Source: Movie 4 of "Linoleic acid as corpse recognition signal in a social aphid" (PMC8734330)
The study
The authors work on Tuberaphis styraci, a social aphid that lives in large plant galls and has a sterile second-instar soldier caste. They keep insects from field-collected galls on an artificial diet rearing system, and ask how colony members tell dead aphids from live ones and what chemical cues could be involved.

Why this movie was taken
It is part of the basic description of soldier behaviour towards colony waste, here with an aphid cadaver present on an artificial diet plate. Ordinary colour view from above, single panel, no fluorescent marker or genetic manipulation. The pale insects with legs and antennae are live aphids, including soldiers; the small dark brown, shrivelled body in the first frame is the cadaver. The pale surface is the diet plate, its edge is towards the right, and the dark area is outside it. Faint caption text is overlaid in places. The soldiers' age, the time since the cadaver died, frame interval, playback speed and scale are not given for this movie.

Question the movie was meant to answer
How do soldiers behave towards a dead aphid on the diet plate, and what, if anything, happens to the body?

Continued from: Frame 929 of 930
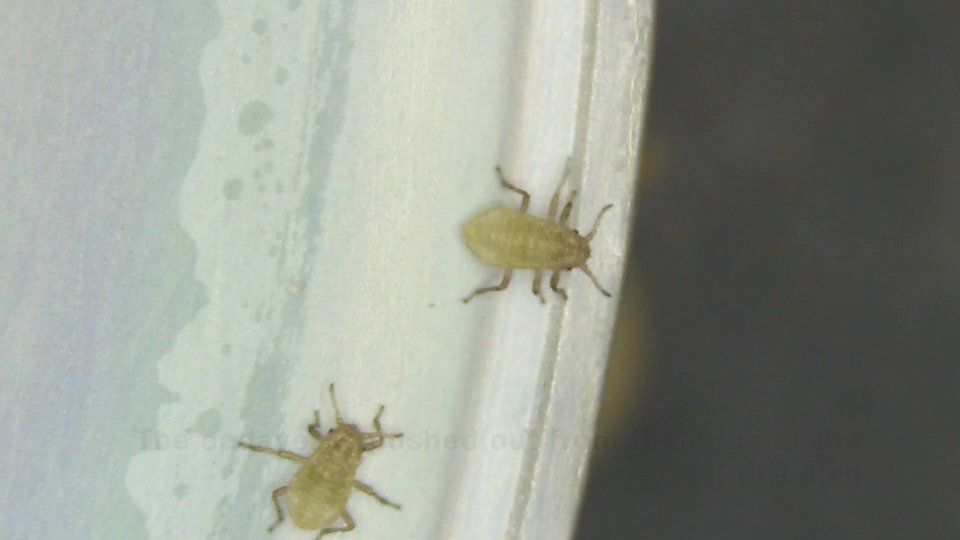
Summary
A soldier of *Tuberaphis styraci* moves a dead aphid by pushing with its head while its legs supply the thrust, in bouts broken by pauses with the antennae held at or near the body. In a natural gall, such work would probably limit fouling and infection. At frame 123 the soldier touches the dried cadaver with an antenna well inside the plate. By frame 225 the body has pivoted and slid along the plate, and from then to frame 505 it moves mainly edgeward, turning and rolling as it goes. At frames 505–507 it tips partly over. By frame 609 soldier and corpse have recoiled together, probably through snagging or hooking. By frame 711 the cadaver is at the rim, partly through a sudden jump that the soldier does not follow. An edit between frames 713 and 715 changes the scene, so one soldier, or even one cadaver, cannot be followed throughout. By frame 791 a pusher has a corpse astride the rim groove. The corpse clears the groove, overhangs by nearly half at frame 895 and is gone by frame 929, leaving the pusher on the lip. No other aphid helps.

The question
The movie answers the behavioural question clearly for the events shown: a soldier pushes a dead aphid head-first and repeatedly, and a cadaver ends up off the dish. Frames 123–711 show transport to the rim, frames 715–895 the push over the groove and lip, and frame 929 the empty edge. The fall itself is not resolved, but the caption names the same outcome.

It does not show one soldier carrying one body all the way, because of the edit and the pusher's changed appearance. Live aphids near the corpse are never pushed, but they are not a matched test. A companion movie shows soldiers also pushing honeydew balls head-first, so the act is not specific to corpses. The movie therefore cannot show that the soldier recognises death, which cue it uses, or how common the behaviour is.

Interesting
1. Uniformly pale aphids near the corpse never push. The first pusher has a darker, patterned head and thorax, but so does the idle bystander after the edit, beside a smoother-looking pusher. In other work, young soldiers mainly clean and old ones attack, and nymphs clean less often (PMC7806863), so age could explain the idle one. Confidence is low; marked soldiers of known age could be offered cadavers.

2. The antennae often reach the corpse between shoves, and pushing resumes after pauses. Repeated contact sensing may sustain or guide the work. Confidence is moderate for the association and low for cause; antennal ablation with sham controls, or solvent-washed cadavers with extracts restored, could test it.

3. The path begins along the plate and then turns edgeward, and the pusher stops at the rim once the load is lost. Soldiers may sense the edge, or may simply hold a heading until contact ends. Confidence is low; track many removals with the edge, slope and light direction varied, and withdraw loads before the rim.

4. Part of the transport comes as sudden jumps or rolls that leave the head clear of the corpse. Snag release may explain them, but so may static charge, which the authors' caption invokes for a honeydew ball on a diet plate. Confidence is low; repeat with a neutralised plate.

